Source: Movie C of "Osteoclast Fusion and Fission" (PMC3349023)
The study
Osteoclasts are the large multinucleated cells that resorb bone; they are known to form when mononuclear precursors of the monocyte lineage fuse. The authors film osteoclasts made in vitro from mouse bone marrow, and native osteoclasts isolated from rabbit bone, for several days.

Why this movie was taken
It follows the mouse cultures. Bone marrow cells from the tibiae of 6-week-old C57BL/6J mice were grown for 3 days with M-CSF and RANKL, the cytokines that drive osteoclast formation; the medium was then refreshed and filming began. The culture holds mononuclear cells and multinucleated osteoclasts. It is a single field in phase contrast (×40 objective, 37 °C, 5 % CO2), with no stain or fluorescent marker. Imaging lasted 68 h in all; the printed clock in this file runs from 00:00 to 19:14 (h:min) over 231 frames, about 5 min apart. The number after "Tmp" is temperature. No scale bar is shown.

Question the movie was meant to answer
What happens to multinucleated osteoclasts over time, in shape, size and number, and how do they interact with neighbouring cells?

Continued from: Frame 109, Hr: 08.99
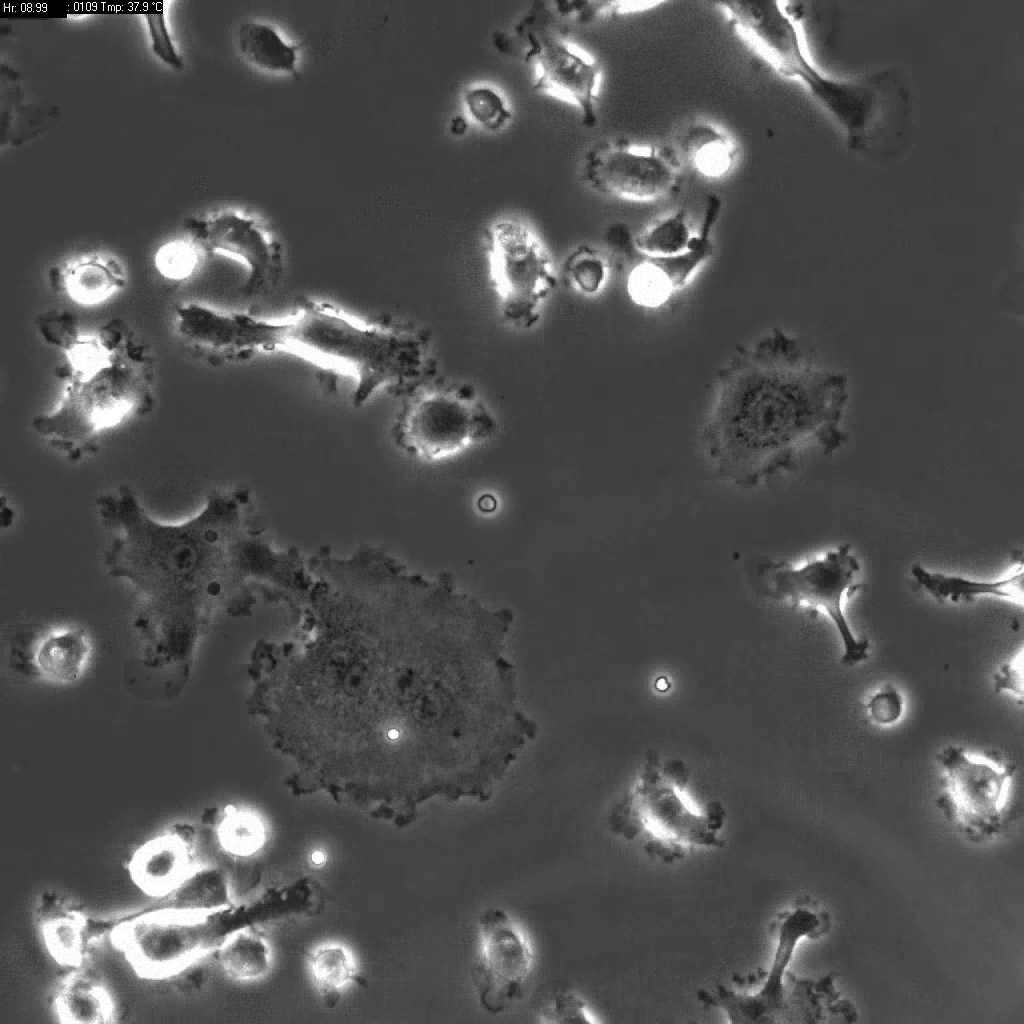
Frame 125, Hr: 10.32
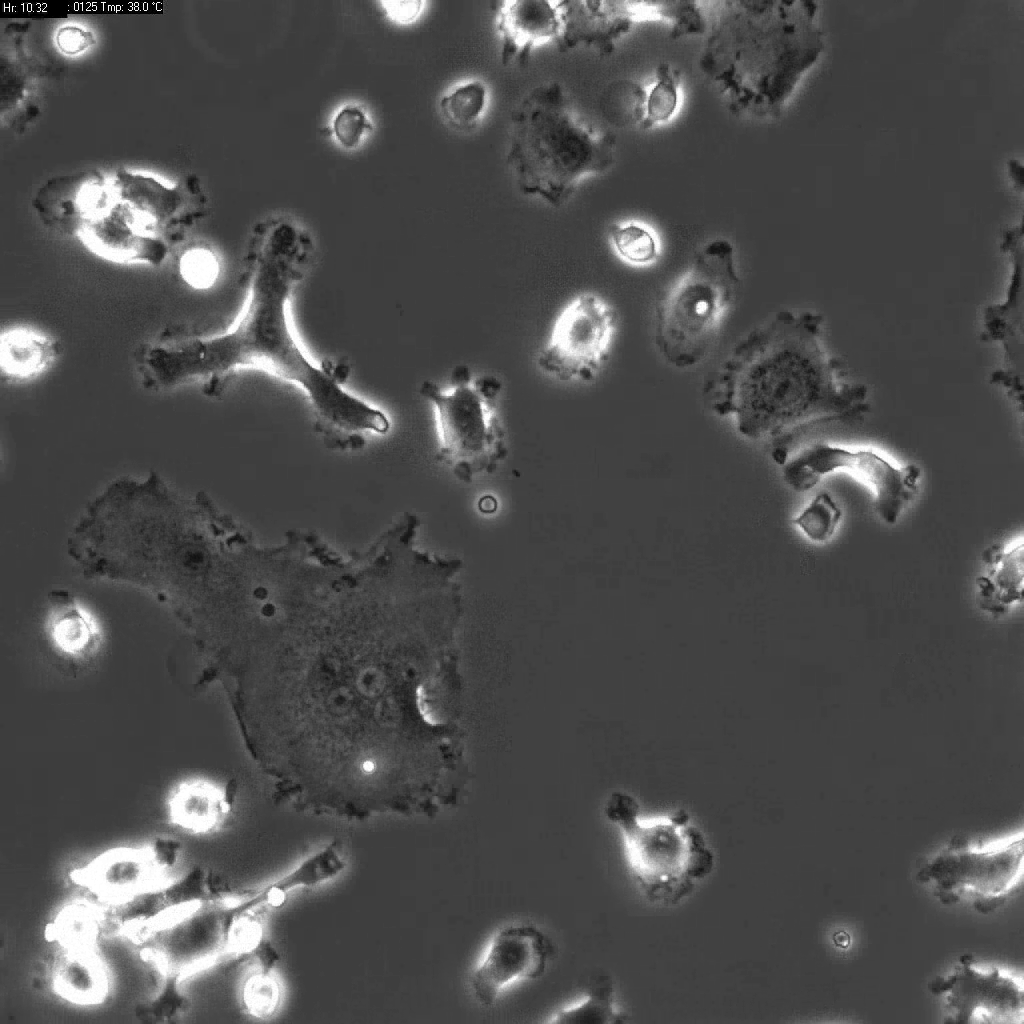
The mid-field osteoclast is probably completing another fusion, with the elongated cell on its left. The two dark droplets identify this partner as the cell that earlier touched the trio and moved off, so a contact that fails once can succeed hours later. Their junction first broadens, then within about 25 minutes is stretched into a narrow, taut neck, as if about to split. Instead it holds and widens over the next 55 minutes into one sheet. The two droplets enter the neck and come to lie on the side of the main body, while that cell's single nucleus stays in its lobe. Such transfer is hard to explain by overlap alone and favours shared cytoplasm. Actomyosin tension and opposing traction probably thinned the bridge, then relaxed as the lamellae spread again, so a narrow neck alone does not predict separation.

Four nuclei now cluster in the main body, as expected if two binucleate cells had merged before.

The strap-shaped osteoclast above broadens at one end, splits that front in two and becomes three-armed. Competing actin-rich fronts with contractile flanks could produce this. It remains one cell, and touching a small neighbour brings no visible fusion. On the right, a small cell curves against a flat cell, also with distinct borders.

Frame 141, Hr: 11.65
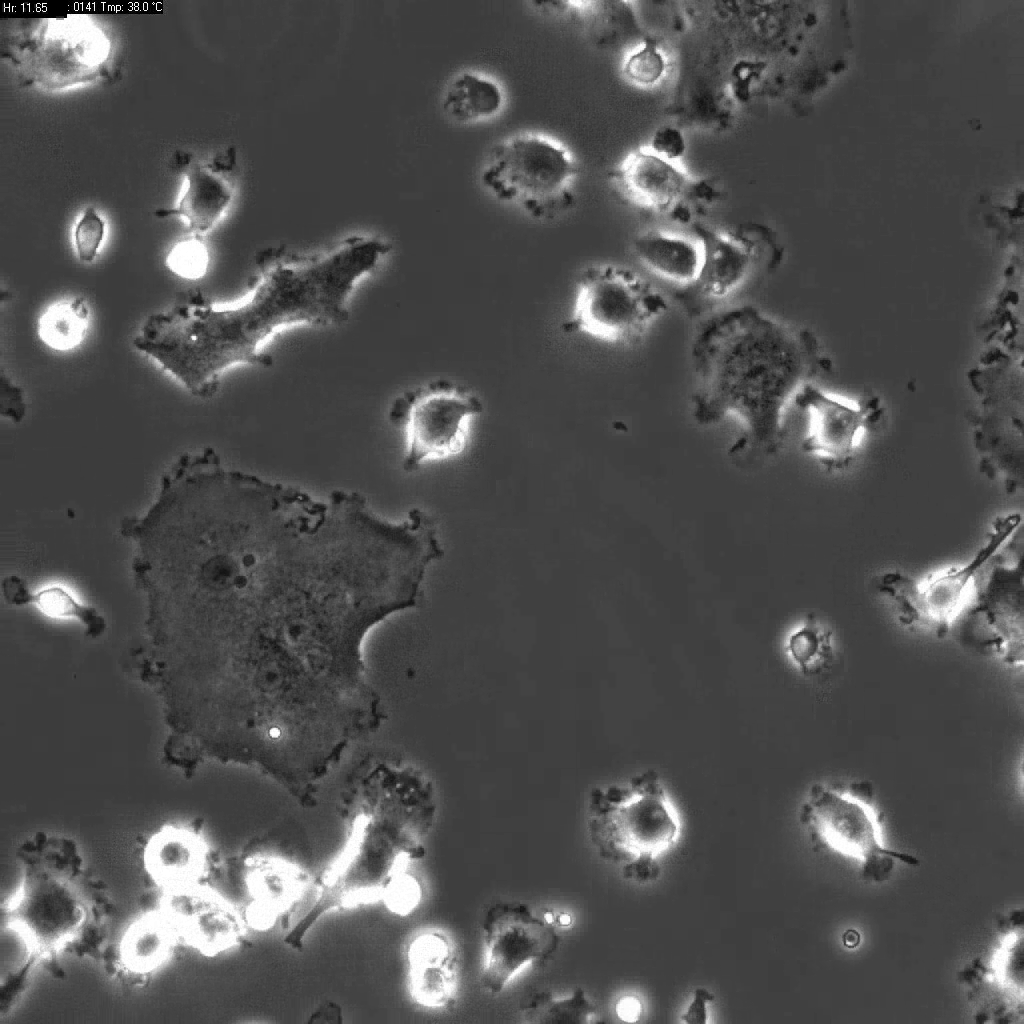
The mid-field osteoclast is finishing its second fusion: it now reorganises as one cell rather than two joined lobes. The left lobe is drawn in over the first 45 minutes or so and the waist fills out into a broad, compact sheet. The lobe's nucleus then keeps travelling inward, roughly halving its distance from the central nuclei by the end and closing on the two dark droplets. Such nuclear gathering strengthens the case for shared cytoplasm. Dynein pulling along microtubules, together with actomyosin contraction, probably drives it. The cell's edge keeps ruffling and ends with a concave right flank, probably contractile between adhesions.

Fusion stays selective. A small cell presses on the lower left border and is off it within about 20–30 minutes without visible merger, and the flat osteoclast's neighbour on the right keeps a distinct border.

The three-armed osteoclast abruptly retracts one arm, then stretches into a two-ended strap. Its competing fronts have thus resolved without fission.

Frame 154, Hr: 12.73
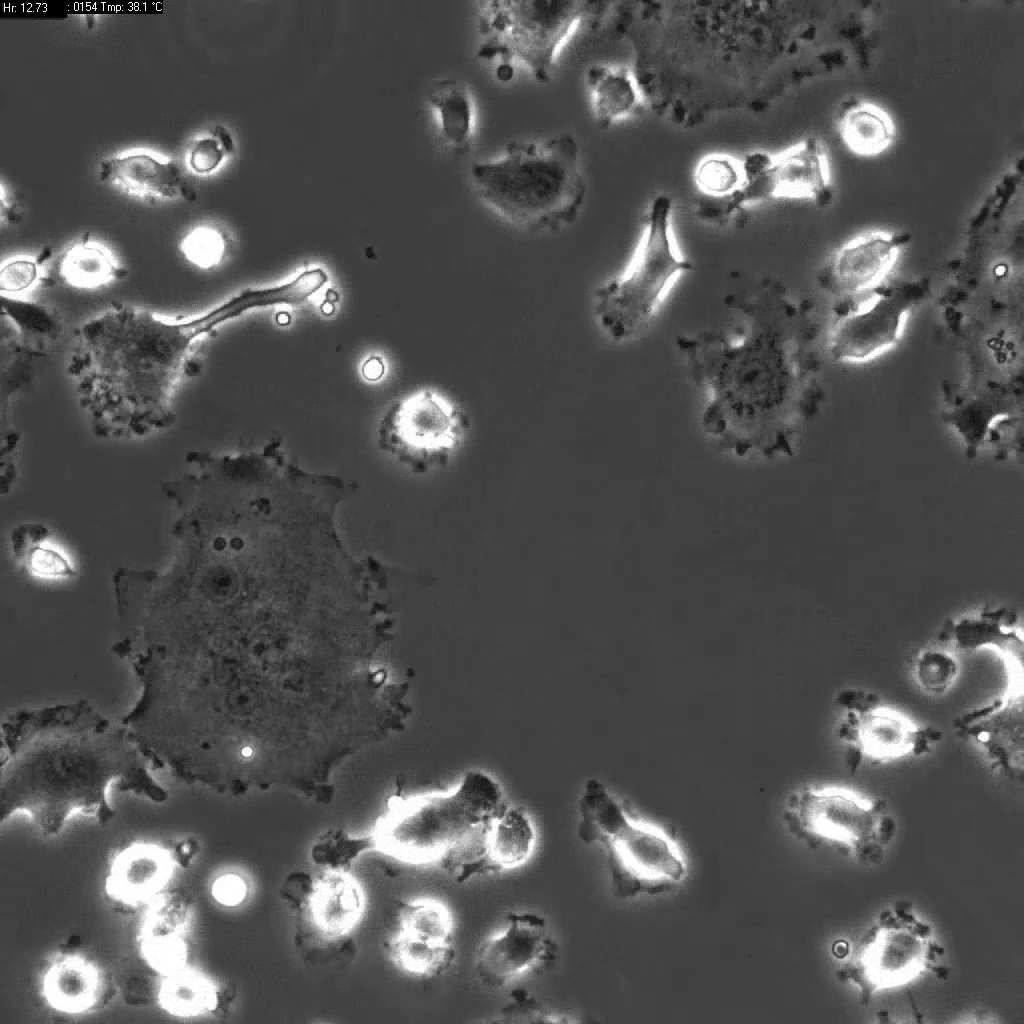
The fused mid-field osteoclast holds together as one cell, and contraction now reshapes its edge rather than dividing it. Its concave right flank refills within about 20 minutes into a nearly round disc. Over the next half hour the margin draws into scalloped arcs between ruffling corners, and the upper part narrows, probably as actomyosin pulls between adhesions. The late-arriving nucleus edges only slightly closer to the others, so gathering has slowed. The two dark droplets slide past that nucleus to its outer side, so they are not simply carried inward with it.

The strap osteoclast above polarises instead. Its body collects into one spreading end while the other arm thins over about 40 minutes to a tail with a swollen tip. No nucleus is evident there, so a lagging rear is likelier than fission.

Fusion remains selective: a granular neighbour briefly reaches the big cell's border and withdraws, while a flat cell now meets its lower left edge, with their margins still distinct.

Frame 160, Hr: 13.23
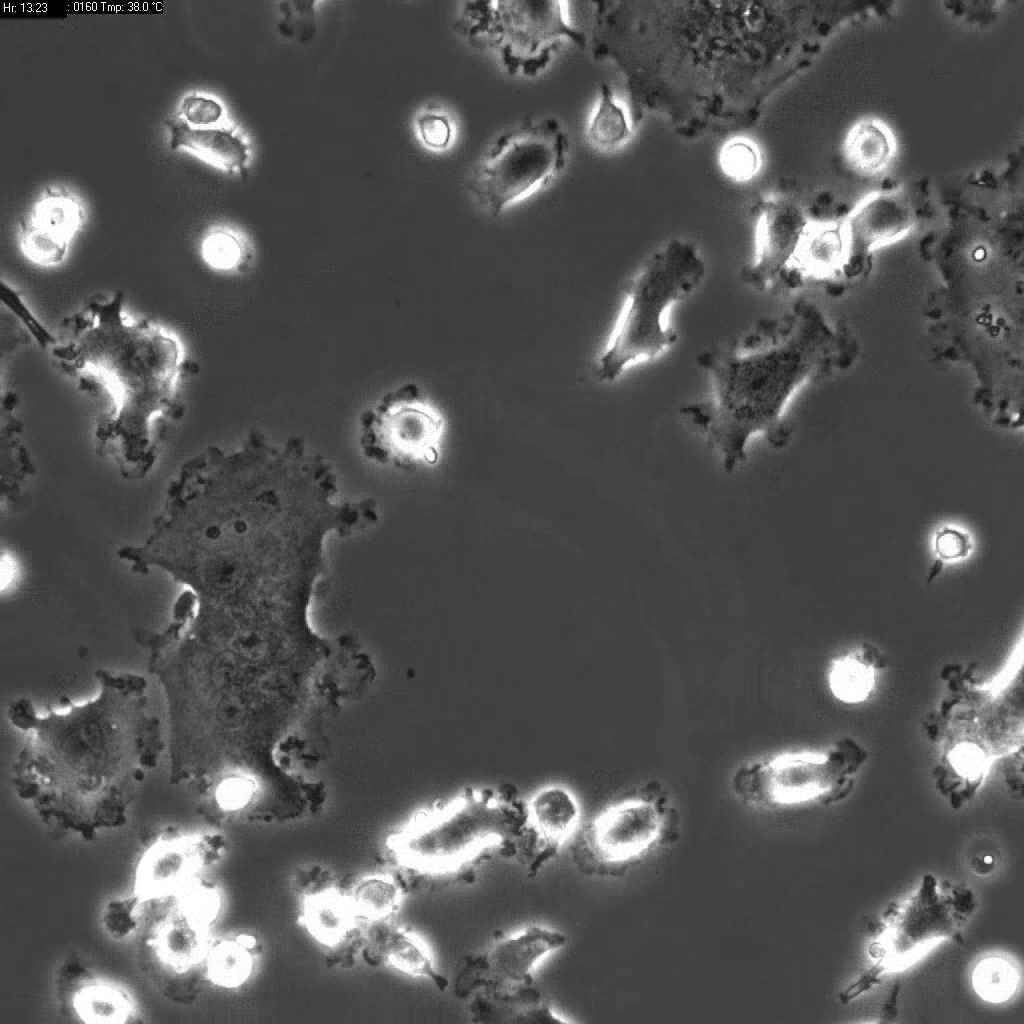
The mid-field osteoclast is contracting into a waisted strap, so its compact disc was as transient as the earlier ones. It stays broad for about 15 minutes, then both flanks draw in over the next 15, the right one first, while ruffling continues at the ends and corners. Actomyosin probably tightens the margin where adhesions have released. Its five nuclei lie along the long axis and the waist falls among them: the late-arriving nucleus, with the two droplets, is above it and the older group of four below. Gathering has stalled short of a tight cluster. Should the waist narrow further, fission could separate the newest nucleus from the rest, but nothing yet shows that it will.

The strap osteoclast pulls its tail back into its body, mostly in the last 10 minutes, after fluctuating in length. Nothing is left behind, which supports a lagging rear rather than fission, and the cell becomes multi-armed again, touching a thin process from a neighbour.

The flat cell at the big osteoclast's lower left withdraws across a clear gap, so that contact was not fusion. A rounded cell moves against its lower edge and stays distinct.

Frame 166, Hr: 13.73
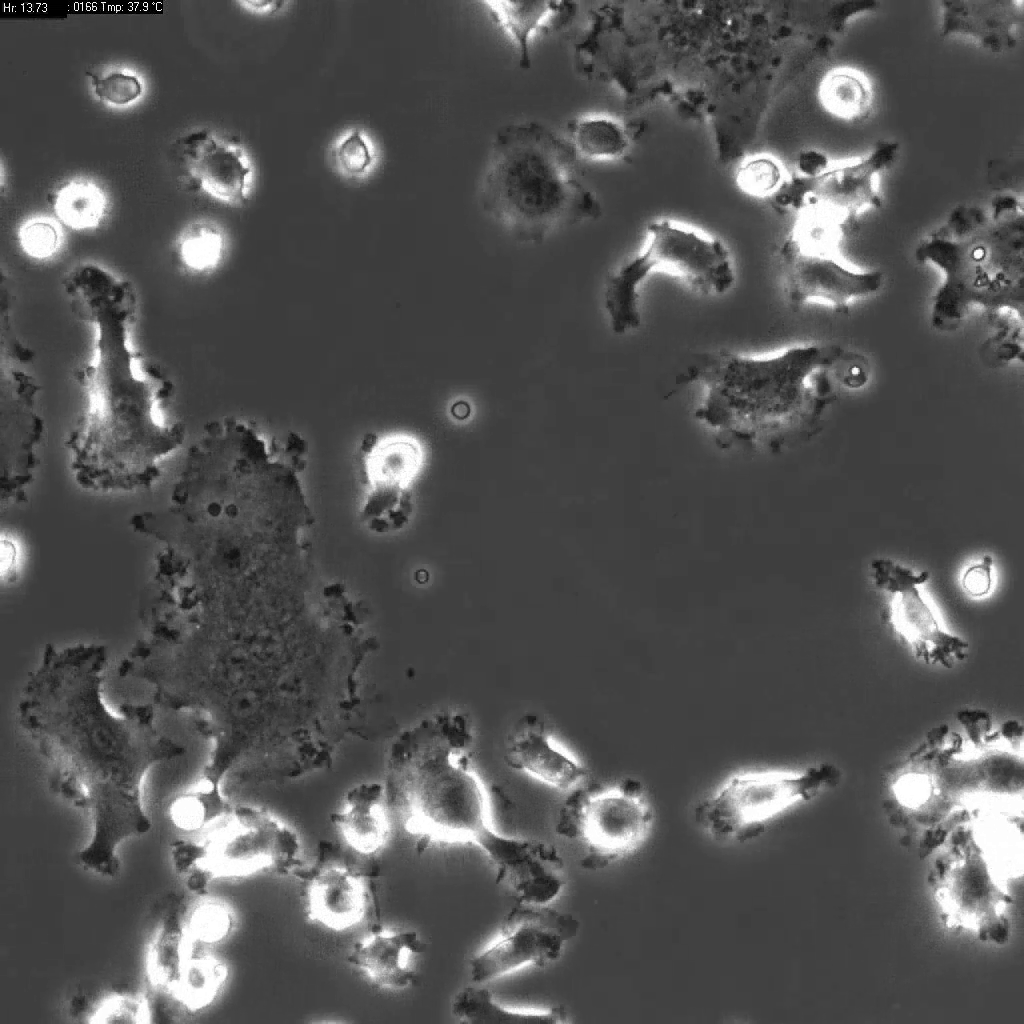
The mid-field osteoclast refills its waist instead of dividing through it, so that constriction was reversible contraction rather than early fission. The right flank fills within about 10 minutes, and ruffles later push out along both sides, leaving a long sheet that is broadest in its lower half. Probably Rac- and Arp2/3-driven protrusion overtook actomyosin tension once the margin regained adhesion. The two droplets stay near the upper end and nuclei remain strung along the axis, so gathering has not resumed. Its lower edge ends drawn to a narrow point beside the bright rounded cell, which is still distinct.

The strap osteoclast gives up its extra arms over about 20 minutes and stretches again. Its spreading end brushes the big cell's upper margin, without visible merger.

Smaller cells also meet without fusing. On the right, a rounded cell reaches a small neighbour, then flattens into a two-ended shape beside it within about 10 minutes. Below, a small cell squeezed between two others comes away intact. Rounded cells crowd the osteoclast at the right edge, where halos hide the borders.

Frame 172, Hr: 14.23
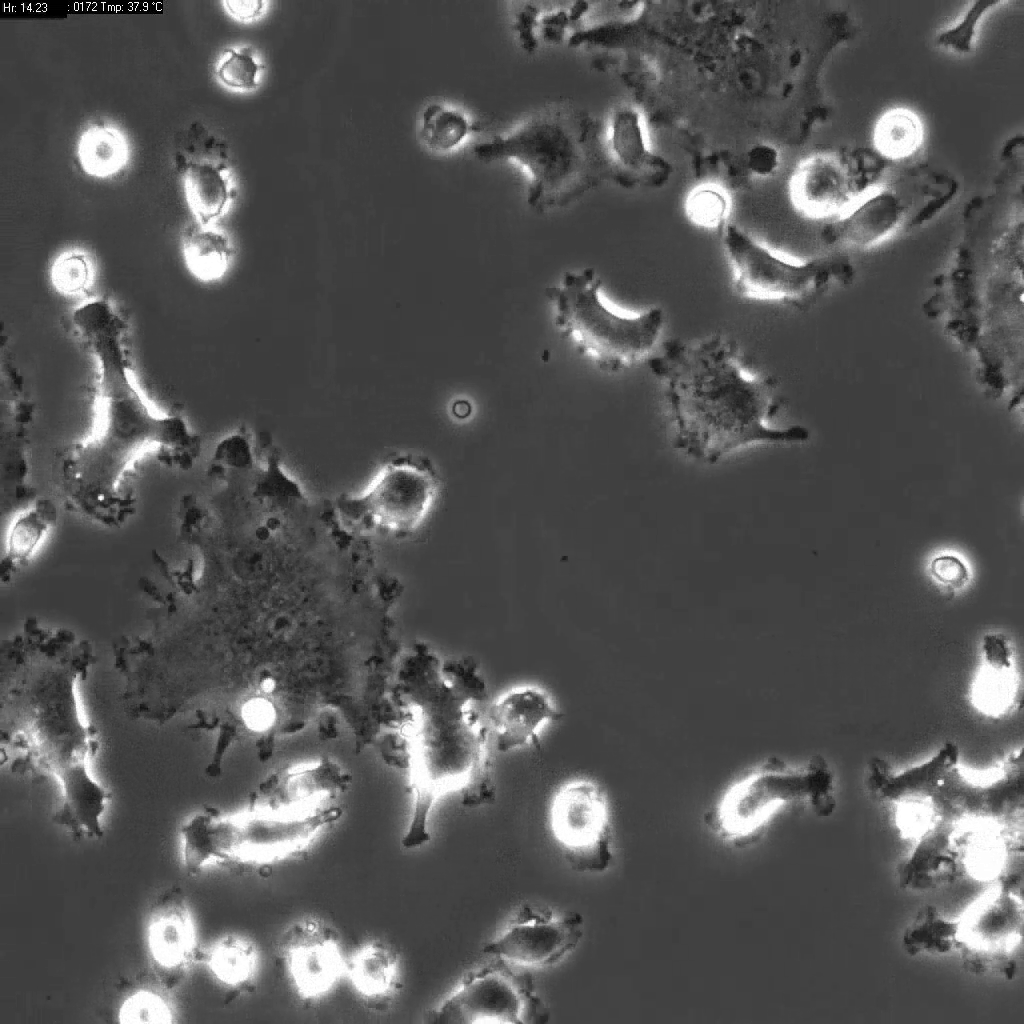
The mid-field osteoclast swaps its strap for a broad, many-cornered sheet. Its pointed lower end retracts within about 5 minutes; later, ruffles widen the base while the upper end draws in between two corners, probably as actomyosin tension moves to whichever margin loses adhesion. Nucleoli stay strung through the body and the two droplets near the top, so the contents are carried with the cell rather than sorted for division.

The bright rounded cell moves inward with the retracting point, and the base then spreads past it. It is probably stuck to the osteoclast's surface. Its halo persists, so this is not fusion; early engulfment of a dying cell is possible but unproven.

An osteoclast-like neighbour pulls in its tail in about 15 minutes, then pushes against the lower right edge while putting out a new tail. A small cell flattens against the upper right. Both borders remain distinct.

The upper-left strap becomes three-armed again. To the upper right, a bent cell rounds up and re-spreads as one crescent within half an hour, so rounding alone does not signal mitosis.

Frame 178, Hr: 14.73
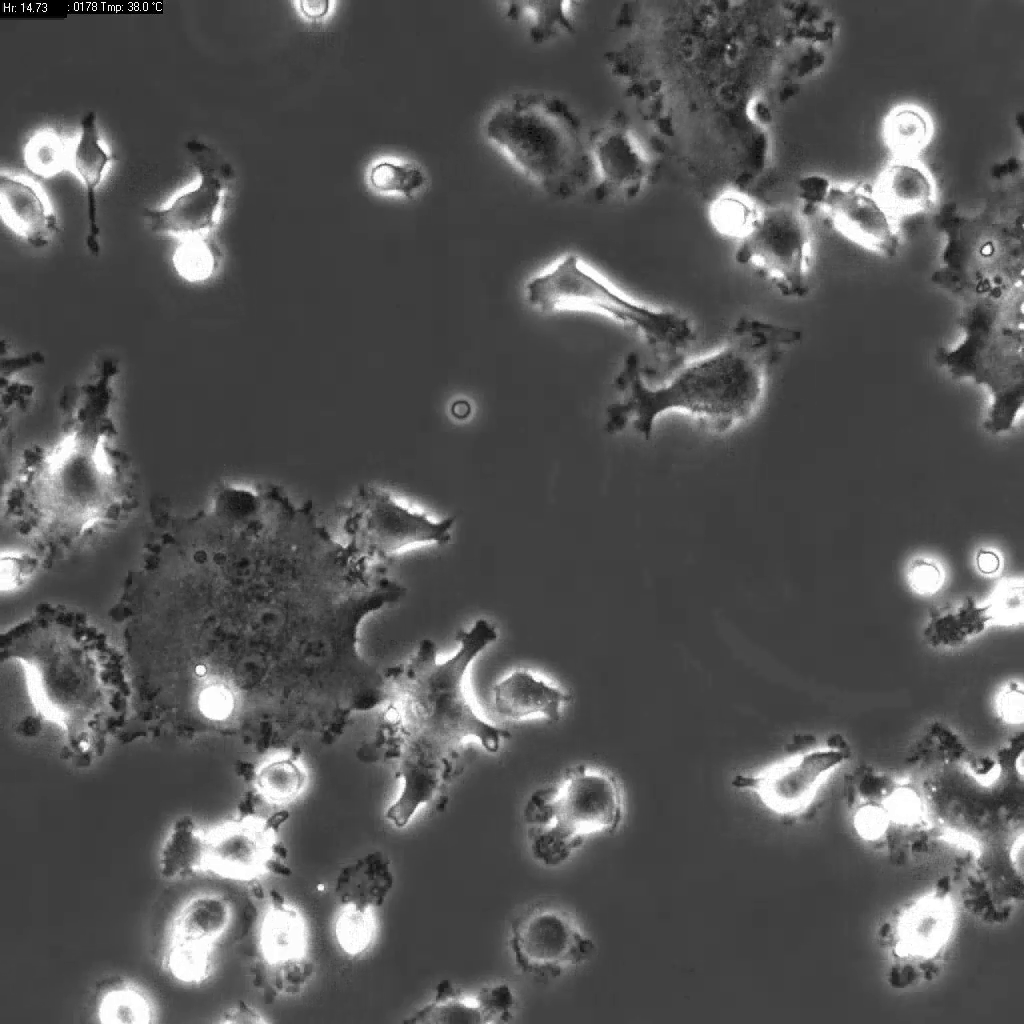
The mid-field osteoclast resolves another would-be division by retraction. Its upper end draws into a peak within about 10 minutes and thins to a knobbed stalk, which shortens back into the body over the last 10 to 15 minutes. Nothing pinches off. Actomyosin probably reels in the stalk as its adhesions release, while actin-rich ruffles spread the rest into a broad disc with several nucleolated nuclei centrally. The bright rounded cell moves in the same direction as the two droplets and stays well inside the margin, supporting attachment to the osteoclast; its halo persists, so neither fusion nor engulfment is shown.

The strap osteoclast above loses its long arm and then its side arm within about 10 minutes, compacts behind a ruffling front, then protrudes again from the end it had just withdrawn. A retracted rear can therefore quickly become a new protrusion.

The lower-right neighbour becomes a many-armed star curving around a small cell, and a flat cell reaches the big osteoclast's left edge. Both contacts keep visible borders, so there is still no clear further fusion.

